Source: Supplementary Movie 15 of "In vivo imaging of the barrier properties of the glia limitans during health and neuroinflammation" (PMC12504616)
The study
The authors made an Aqp4-mRuby3 knock-in mouse whose glia limitans, the astrocyte layer enclosing brain and spinal cord tissue, is fluorescent. They use two-photon microscopy in living, anaesthetised mice to locate immune cells relative to this layer.

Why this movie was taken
It belongs to the CD8 T cell neuroinflammation experiments. Female reporter mice expressing ovalbumin in oligodendrocytes (ODC-OVA) received naive GFP+ ovalbumin-specific OT-I CD8 T cells, then LCMV-OVA virus, and were imaged 6-7 days after infection, most likely through a cervical spinal cord window (site not labelled in the frames). Red: AQP4-mRuby3, glia limitans. Green: GFP+ OT-I cells; these reporter mice probably also carry the dimmer VE-cadherin-GFP. After a title card, left is a top view (XY maximum projection) and right a side view (YZ maximum projection). In the paper's side views, border spaces lie above the red layer and tissue below. A light-blue circle marks a region in both views. The printed clock, probably min:s, reads 41:10 at the end. Scale bars 20 µm.

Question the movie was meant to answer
How do OT-I cells, particularly in the circled region, move and change position relative to the glia limitans over time?

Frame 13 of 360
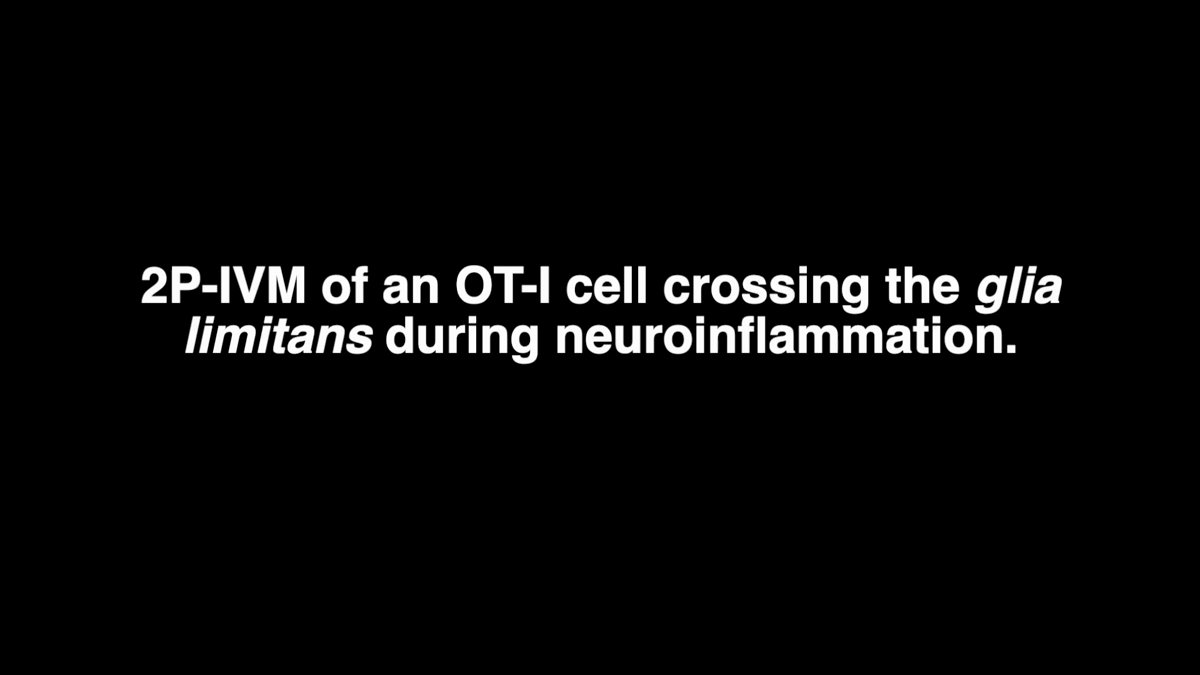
The glia limitans is the outermost layer of the central nervous system: astrocyte endfeet, packed with the water channel AQP4 and backed by a basement membrane, that separate brain and spinal cord tissue from the cerebrospinal fluid-filled border spaces. In other work, activated T cells can leave vessels into these border spaces, yet entering the tissue requires a further step across this layer. Here AQP4-mRuby3 reports the astrocyte barrier and GFP reports OT-I CD8 T cells, whose receptor recognises an ovalbumin peptide on MHC class I. Infection with LCMV-OVA should prime and expand these cells, while oligodendrocytes carrying the same antigen lie beneath the barrier as potential targets. At 6–7 days after infection, the OT-I population is probably near its effector peak, when motility and integrin adhesion favour tissue invasion.

The experiment asks whether, and how fast, an individual T cell passes from the border side to the tissue side, and whether the astrocyte layer changes locally as it does so. This opening frame is only a title card announcing an OT-I cell crossing the glia limitans; it shows no cells or tissue, so the starting positions of the T cells and the state of the barrier remain to be seen.

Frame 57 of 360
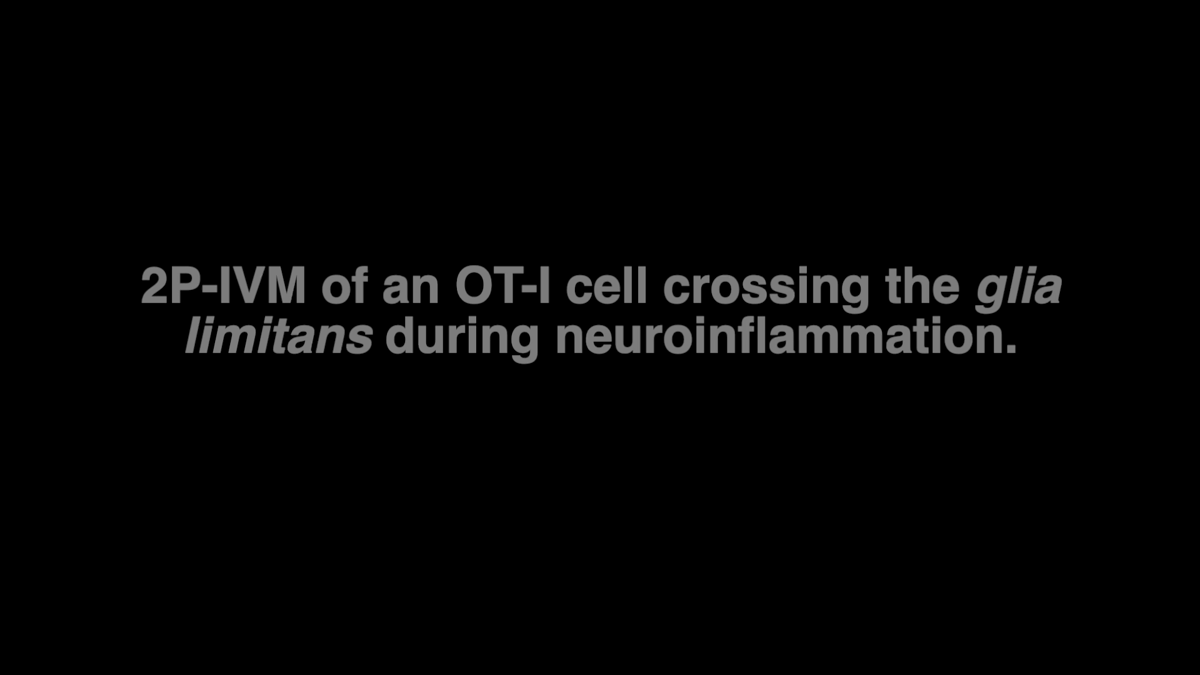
The T cells and the glia limitans are still out of view: only the title card is shown, now fading, so this interval carries no information about OT-I movement or the state of the barrier. The title's statement that a cell crosses is the authors' interpretation, and the side view will have to support it.

A convincing crossing would show one continuously tracked OT-I cell body moving from above the AQP4-mRuby3 layer to below it. Overlap in the top view alone would not suffice, because that projection merges cells at different depths. T cells could also crawl along the border surface, pause against it, or return from the tissue side, so direction has to be read from successive positions rather than assumed.

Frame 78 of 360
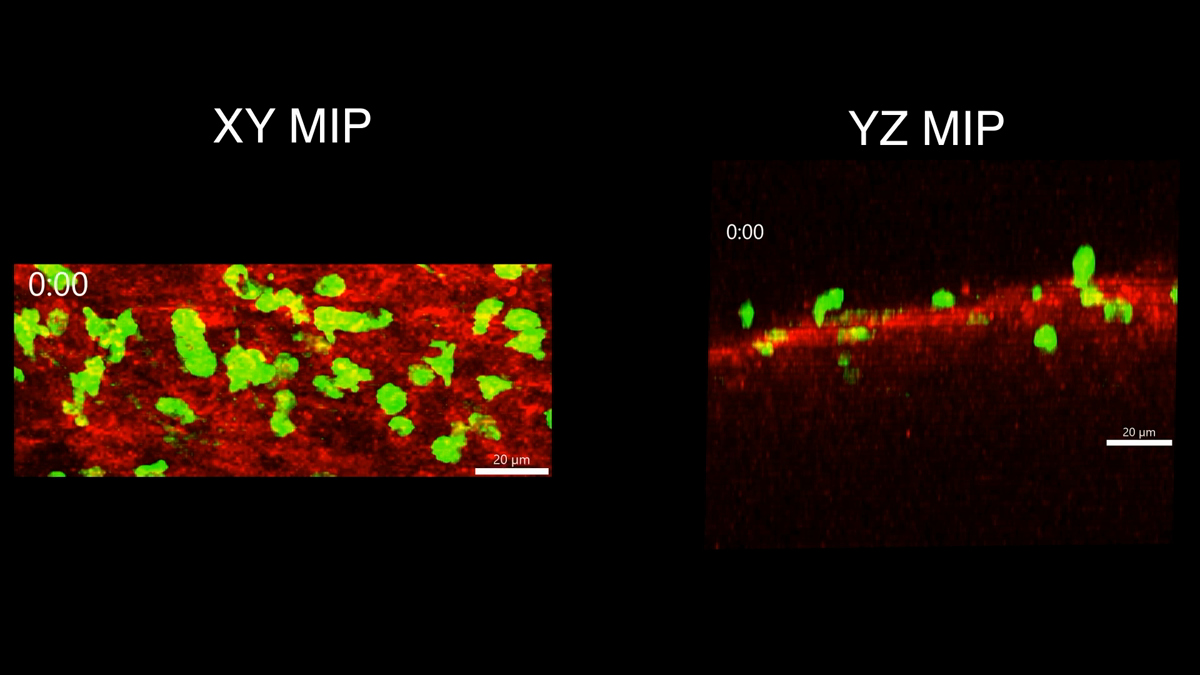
At the start of the recording, OT-I cells already occupy both sides of the glia limitans, so some had probably entered the tissue before imaging began. In the side view, AQP4-mRuby3 marks a thin, sloping sheet of astrocyte endfeet. Several T cells sit on its border side, others overlap the sheet, and one compact cell lies clearly beneath it, with dimmer GFP signal below it elsewhere. This gathering at the sheet fits a barrier that slows T cells, though adhesion or antigen-presenting cells in the border space could also hold them there.

From above, the cells range from rounded to elongated and lobed, shapes typical of crawling, activated T cells, but shape alone does not prove movement. The sheet looks largely continuous; a passage narrower than the optical resolution could be missed.

The clock stays at 0:00 and no cell moves, so this is the baseline. No crossing cell can be identified yet.

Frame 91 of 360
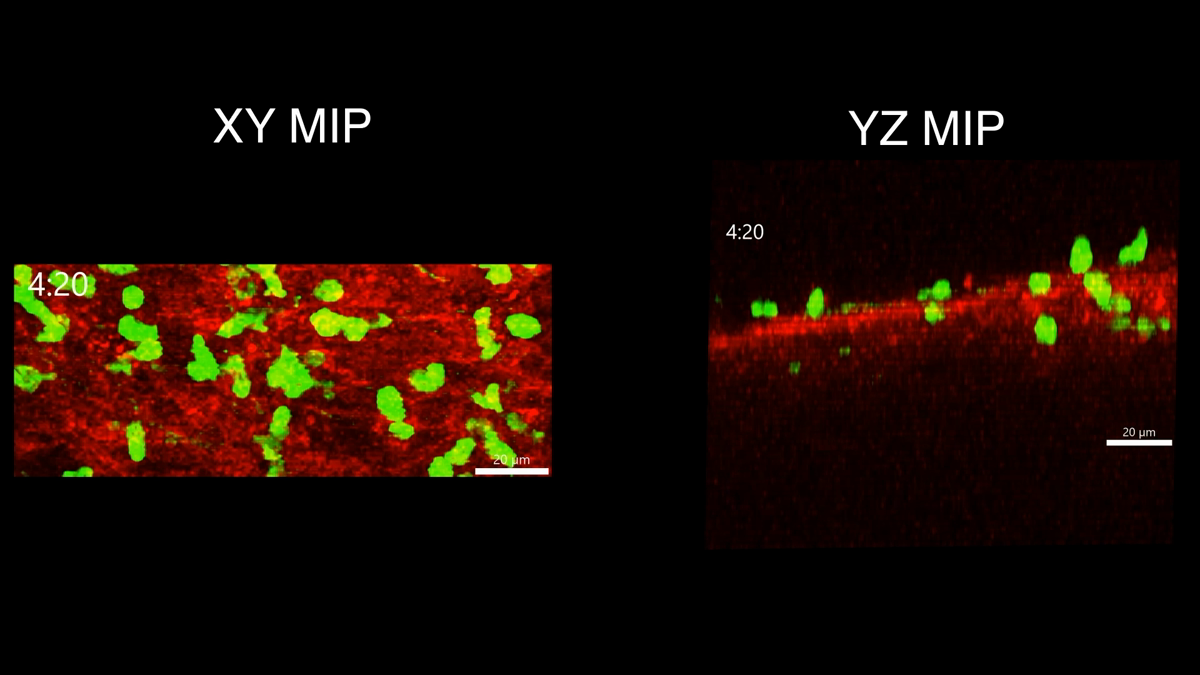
The OT-I cells are alive and crawling: within four minutes most have changed shape or place, while the astrocyte sheet stays put. From above, elongated and lobed cells give way to rounder ones, and several cells that touch one another at 2:10 have separated by 4:20, so those contacts were brief. Such remodelling probably reflects actin-driven protrusion and contraction. Volumes come about two minutes apart, long enough for a fast T cell to travel more than its own length, so many identities cannot be carried across.

Movement is uneven. In the side view, a tall cell on the border side and the compact cell beneath the sheet appear to hold nearly the same positions, probably anchored by adhesion or antigen contact, while cells elsewhere along the border surface shift. Cells near them at the sheet also regroup, some now lying just below it, but overlap in projection prevents tracing any one through. AQP4-mRuby3 shows no obvious gap, and no crossing is demonstrated yet.

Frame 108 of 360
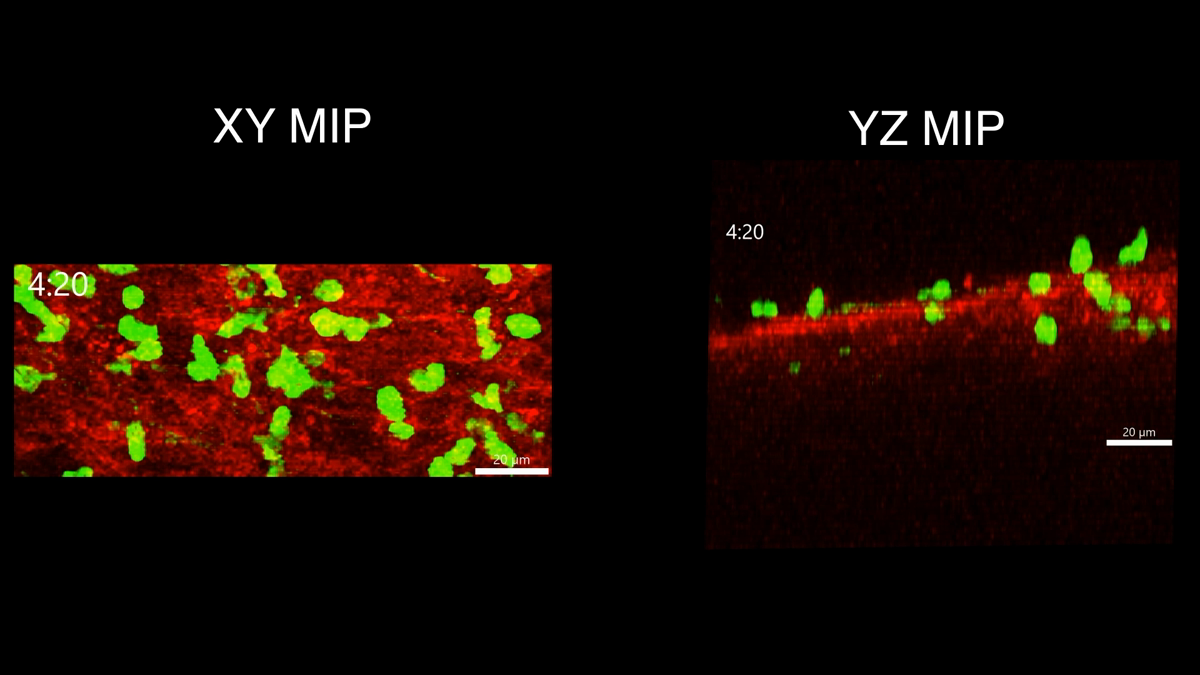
The T cells and glia limitans have not advanced: the clock holds at 4:20 and the same volume is repeated, so the stillness says nothing about arrest or anchoring of the cells.

The held view does sharpen where cells stand relative to the barrier. Toward the end where the sheet lies deeper, a pair of OT-I cells and one upright cell rest on the border face of the AQP4-mRuby3 sheet. Further along, another cell, just beneath a border-side neighbour, overlaps the sheet itself. That overlap could be a cell squeezing between endfeet, but also one lying in front of or behind a sloping part of the sheet. Small, dim GFP spots within the tissue are much smaller than the T-cell bodies. One has kept the same place, about 12 µm beneath the sheet, since 0:00, so it is probably a fixed structure such as a vessel junction carrying VE-cadherin-GFP. The others may be thin parts of cells, and none should be counted as an infiltrated T cell. No crossing can be read from this single time point.

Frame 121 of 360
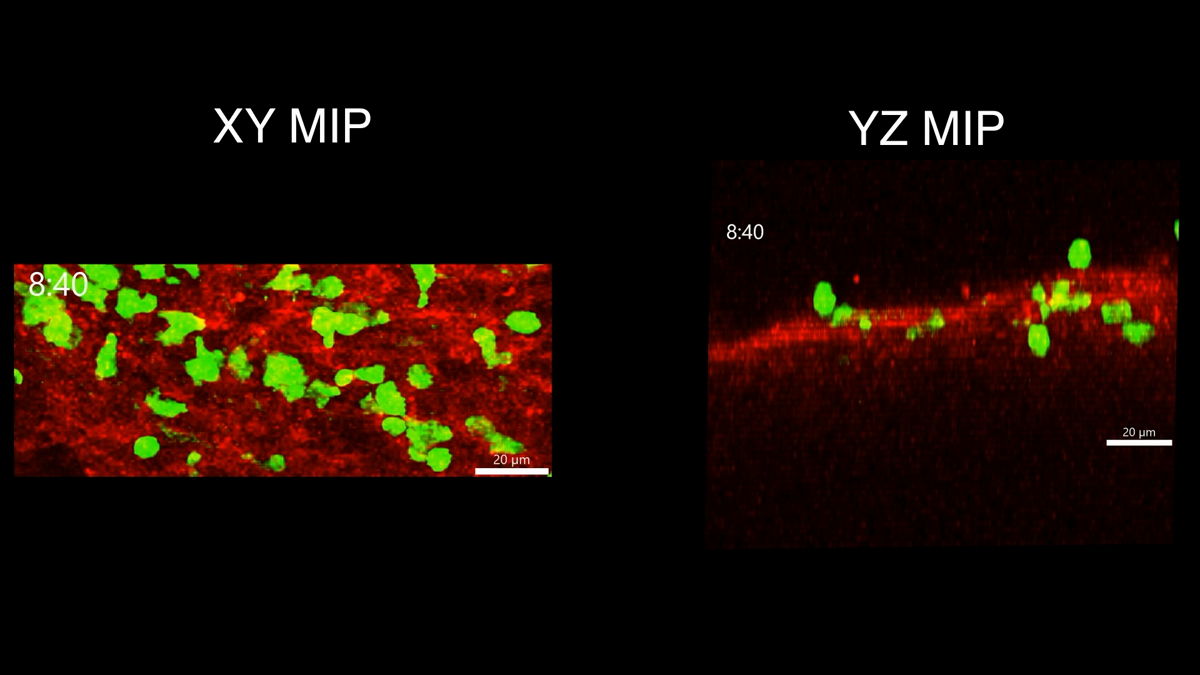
The OT-I population splits into movers and stayers. Over two volume intervals, most T cells change place or outline: from above, the spaced, elongated and lobed cells at 6:30 give way by 8:40 to crowded groups, with contacts re-forming. In the side view, some border-side cells lie low along the AQP4-mRuby3 sheet at 6:30, as expected of cells crawling on a surface; by 8:40 a taller cell stands on that border face.

The tall border-side cell and the compact tissue-side cell still hold their places. So does a smaller cell at the upper margin of the AQP4 band, almost directly above the compact cell and about 13 µm shallower, which has been there since 0:00. This strengthens the case for local arrest on both faces of the barrier, though adhesion and antigen contact cannot be told apart here. Beyond them, cells that straddled the sheet at 6:30 are replaced by bodies below it at 8:40. Inward movement is plausible, but so is crawling within the tissue, so a crossing remains unproven. The sheet shows no lasting gap.

The dim tissue spot weakens by 8:40 but a trace stays at the same site, so a fixed vessel junction remains a reasonable reading.

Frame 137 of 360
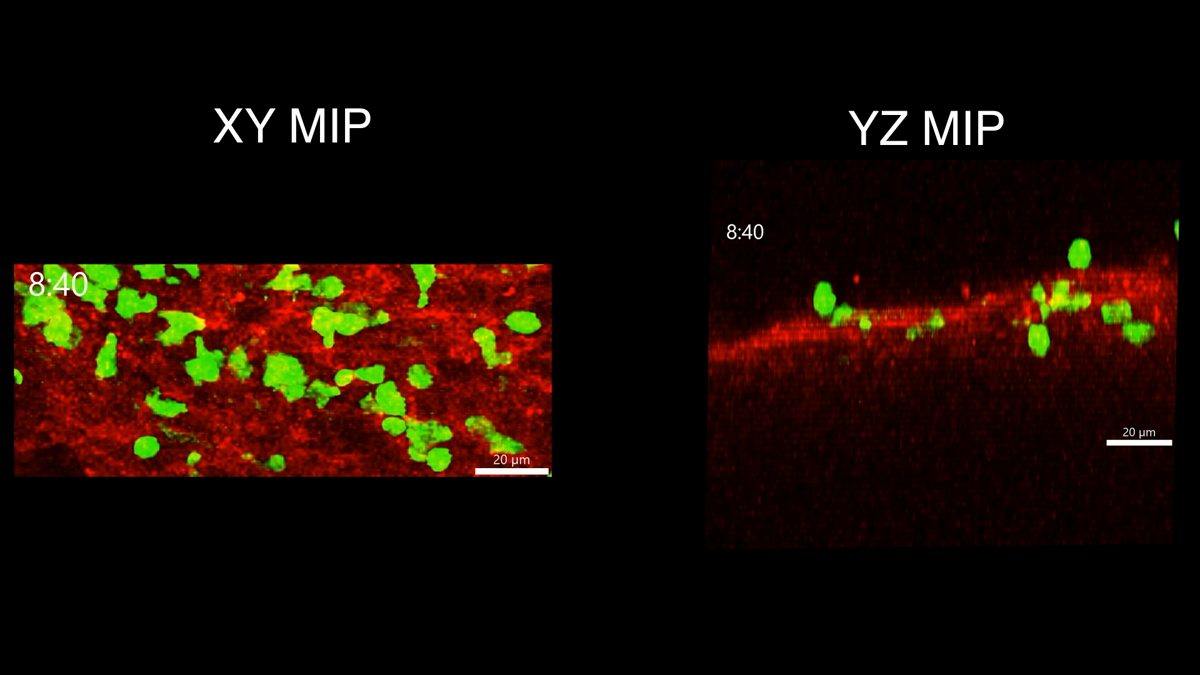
The OT-I cells and the glia limitans are unchanged because the clock stays at 8:40 and the same volume is held, so this interval adds nothing about T-cell speed or arrest.

The held view does show how a passage could be mistaken. Above the compact tissue-side cell, small tapered GFP bodies meet at a narrow waist within the AQP4-mRuby3 sheet. A T cell squeezing through a tight gap takes on a waist like this, because its stiff nucleus has to deform to follow the leading edge. Overlap is the likelier cause here: one of these bodies is the stationary cell at the band's upper margin, present at this site in every volume so far, and from above other T cells crowd beside it at the same positions along the sheet. The compact cell was already in the tissue at 0:00, so it cannot be the product of a crossing seen here.

The AQP4 signal is also broader in this region, probably because a curved sheet is projected onto one plane. Cells within or just under that band therefore cannot be assigned confidently to either side.

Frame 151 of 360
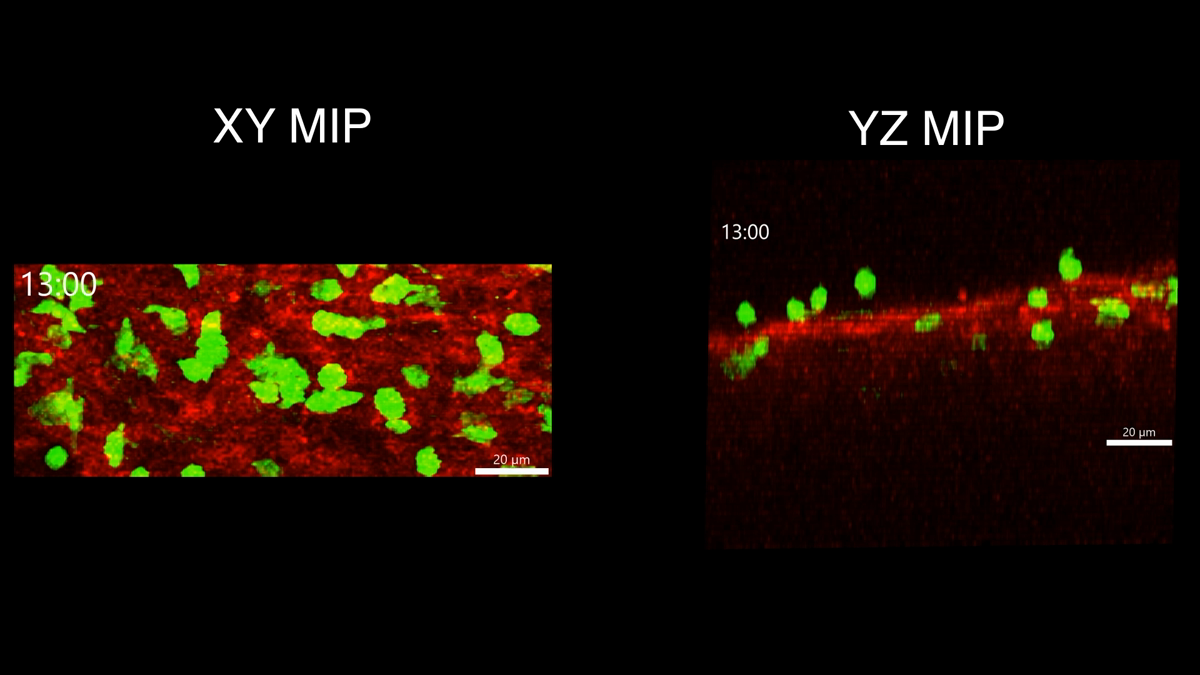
The OT-I cells keep crawling along both faces of the glia limitans, and a T cell new to this view appears on the tissue side. At 10:50, cells at one end of the top view form a connected group; by 13:00 it has broken up into separate elongated, tapered cells, so these contacts last minutes at most.

In the side view, four cells now stand on the border side there. Three are at or near the endfeet; the fourth, new in this view, stands clear of them by most of a cell diameter. A dimmer, ragged body lies just beneath the AQP4-mRuby3 sheet. It may have crossed between volumes, but it could equally have crawled in through tissue or from outside the imaged region. A border-side cell stands above it both before and after, so no single cell can be traced through.

The tall border-side cell, the compact tissue-side cell and the cell at the band's upper margin above it all remain in place after 13 minutes. The neighbours that formed a waist with that upper cell have moved off, leaving it rounded and alone, so the waist was an overlap of cells. The astrocyte layer shows no lasting gap.

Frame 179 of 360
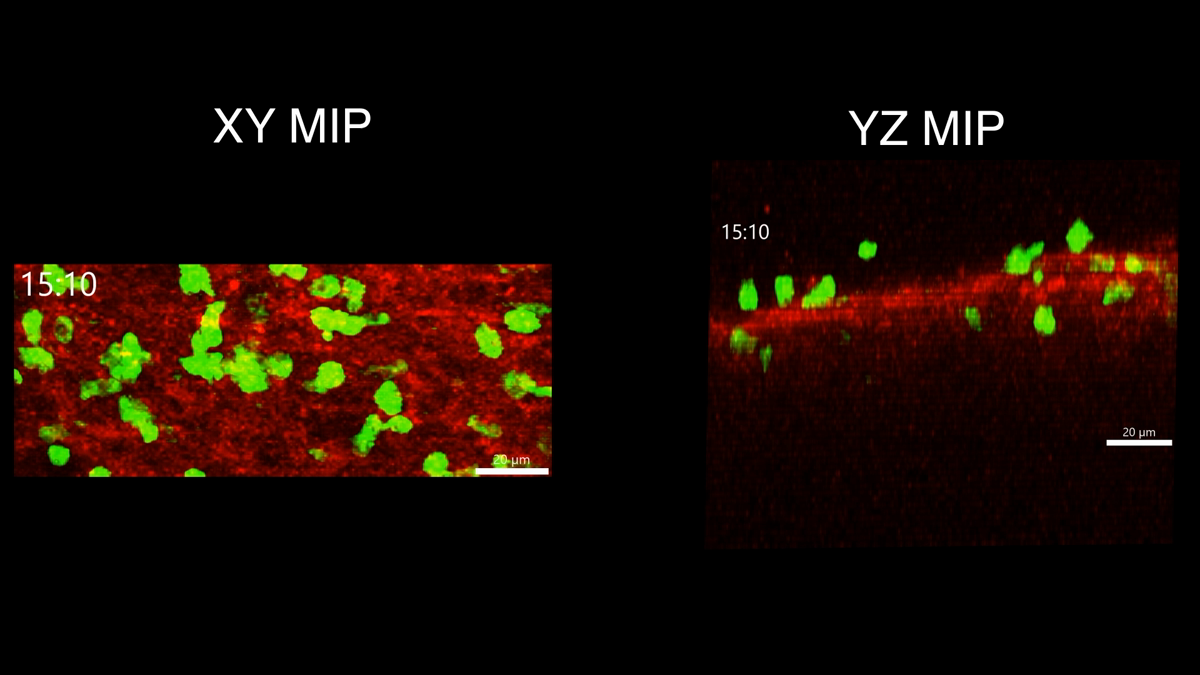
The OT-I cells continue to sort into stayers and movers, and a passing cell comes up beside a stationary one at the glia limitans. By 15:10 a large lobed body with an upward arm lies on the border face above the compact tissue-side cell, with a small GFP spot beneath it within the AQP4-mRuby3 band. That picture resembles a T cell inserting a protrusion between endfeet. However, the spot lies where the stationary cell at the band's upper margin has been since 0:00, and from above an elongated crawling cell has arrived next to it. Two overlapping cells are therefore the likelier reading.

The whole sheet has shifted upward, probably by tissue motion, so only positions relative to it count. On that basis the compact cell is within a micrometre or two of its earlier depth, so it remains a stayer. The ragged tissue-side body has become two smaller, separate bodies, so it may have been overlapping cells. From above, several cells, including one elongated cell, barely move while their neighbours rearrange. No complete crossing is visible.

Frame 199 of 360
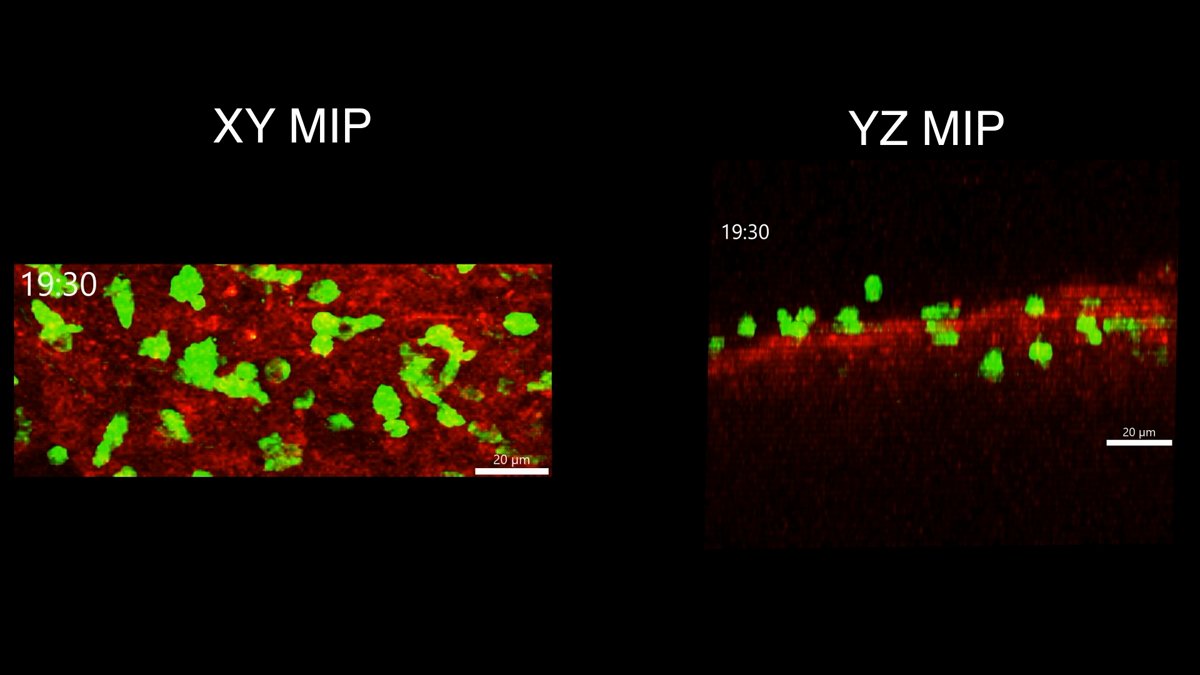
The OT-I cells keep remodelling at the glia limitans, and one long-standing resident leaves. The tall border-side cell, in place since 0:00, is still present at 17:20 but gone by 19:30. A bilobed body then lies within and just below the AQP4-mRuby3 band close to its site, which would fit an inward crossing. From above, though, that body corresponds to a cell more than 10 µm farther into the field, while the tall cell stood near the imaging edge. The tall cell therefore more probably crawled away or out of view, and its long stay was an arrest that ended.

The large lobed body on the border face has moved off by 17:20, leaving the stationary cell at the band's upper margin in its usual place above the compact cell, so nothing has descended there. Farther along, another body straddles the sheet at 19:30 where no cell stood at 17:20. Part of it lies on each side, but it too sits near the imaging edge and has no traceable origin.

The compact tissue-side cell stays put, while the dim tissue body gives way to a brighter, slightly deeper one, probably by crawling within tissue. The astrocyte sheet dips as a whole without opening a visible gap.

